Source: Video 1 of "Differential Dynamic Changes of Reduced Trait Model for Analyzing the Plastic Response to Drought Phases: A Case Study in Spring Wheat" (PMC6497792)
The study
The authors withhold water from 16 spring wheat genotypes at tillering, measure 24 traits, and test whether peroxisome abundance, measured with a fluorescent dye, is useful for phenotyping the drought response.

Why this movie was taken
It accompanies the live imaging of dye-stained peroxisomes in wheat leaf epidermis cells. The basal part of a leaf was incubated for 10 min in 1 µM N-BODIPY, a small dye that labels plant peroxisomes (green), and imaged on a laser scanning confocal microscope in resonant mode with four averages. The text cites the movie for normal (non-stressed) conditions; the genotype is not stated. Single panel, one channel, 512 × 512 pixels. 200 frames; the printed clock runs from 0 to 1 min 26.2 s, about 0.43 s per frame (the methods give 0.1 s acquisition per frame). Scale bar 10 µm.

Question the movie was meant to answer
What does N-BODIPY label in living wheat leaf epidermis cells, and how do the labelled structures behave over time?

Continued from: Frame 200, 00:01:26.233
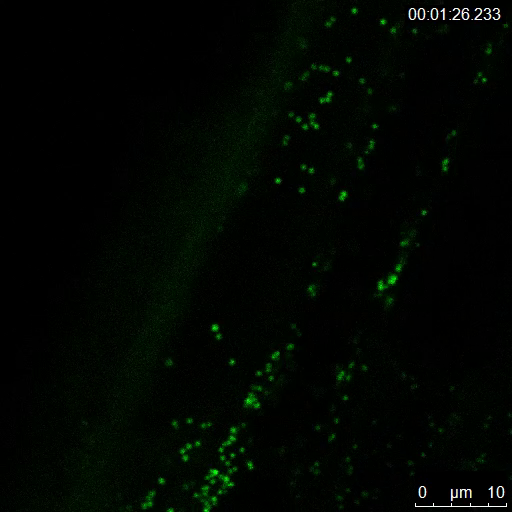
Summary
The wheat epidermal cells carry many small N-BODIPY-labelled organelles, about 0.5 µm wide at half-maximum, along lasting routes in cytoplasm probably thinned by large vacuoles. Straight, narrow gaps that almost no body enters in 86 s divide the field, probably at cell walls, into a left-hand cell, the tip of another cell in the lowest cluster, and a cell holding both the central stream and the opposed track. In that last cell, bodies run down the track at about 5–9 µm/s, cross an oblique strand at 6–9 µm/s and climb the stream at 2–7 µm/s, a circulation. After 55 s the strand slows and by 62 s is almost empty; bodies then jam at the junction and fill a lower strand instead. In the cell tip they round the end at about 0.5–1 µm/s. The left-hand cell queues and releases batches, after 31 s and 57.6 s, past bodies that barely move. In other plants myosin XI and actin drive such movement, and they probably do here.

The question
Partly. The movie clearly shows behaviour: N-BODIPY labels discrete bodies that pause, run, reverse and share routes. The 0–8.7 s frames show opposed traffic in both the central and the left-hand cell, 39.4 s shows convoys and a stalled row, 61.1 s shows queue release beside held bodies and the arching file leaving the track, and 86.2 s shows the stream still busy. Bunches repeatedly separate, favouring temporary crowding over fusion. Fast-body speeds are estimates, because a runner can cover over 3 µm between frames and neighbours look alike. Identity is not answered. N-BODIPY labels peroxisomes in tobacco and Arabidopsis (PMC5286434), and peroxisomes in another study's leaf epidermis averaged up to 6.3 µm/s (PMC13012880), so size and motion fit; but without a second marker, lipid droplets and other organelles are not excluded. The diffuse edge band may be wall or cuticle signal.

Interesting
First, the track-to-stream strand loses its traffic after about 55–62 s while organelles keep arriving, and the lower strand fills from about 1–2 to 5–7 bodies per frame. The rerouting is clear; whether the strand retracted, left focus or lost its actin is not. Fast volume imaging with actin and tonoplast markers would test it.

Second, some bodies hold within a micrometre for over a minute beside runners in the same cell, one apparently for the whole movie, while others leave after seconds. Reversible tethering is plausible, as are idle motors; optical tweezers have shown peroxisomes attached to chloroplasts (PMC4809892). Co-imaging ER and chloroplasts, tweezer pulling and myosin inhibition could separate these.

Third, queued groups sometimes leave almost together, as around 57.6–59.4 s. A cleared blockage or a pulse of flow could explain this; confidence is moderate, since few releases were seen. In tobacco, peroxisomes and a motor-free tracer move at similar speeds (PMC4591342), so flow must be considered. Tracking such a tracer alongside labelled organelles, with actin imaged, would distinguish flow from motor-driven release.

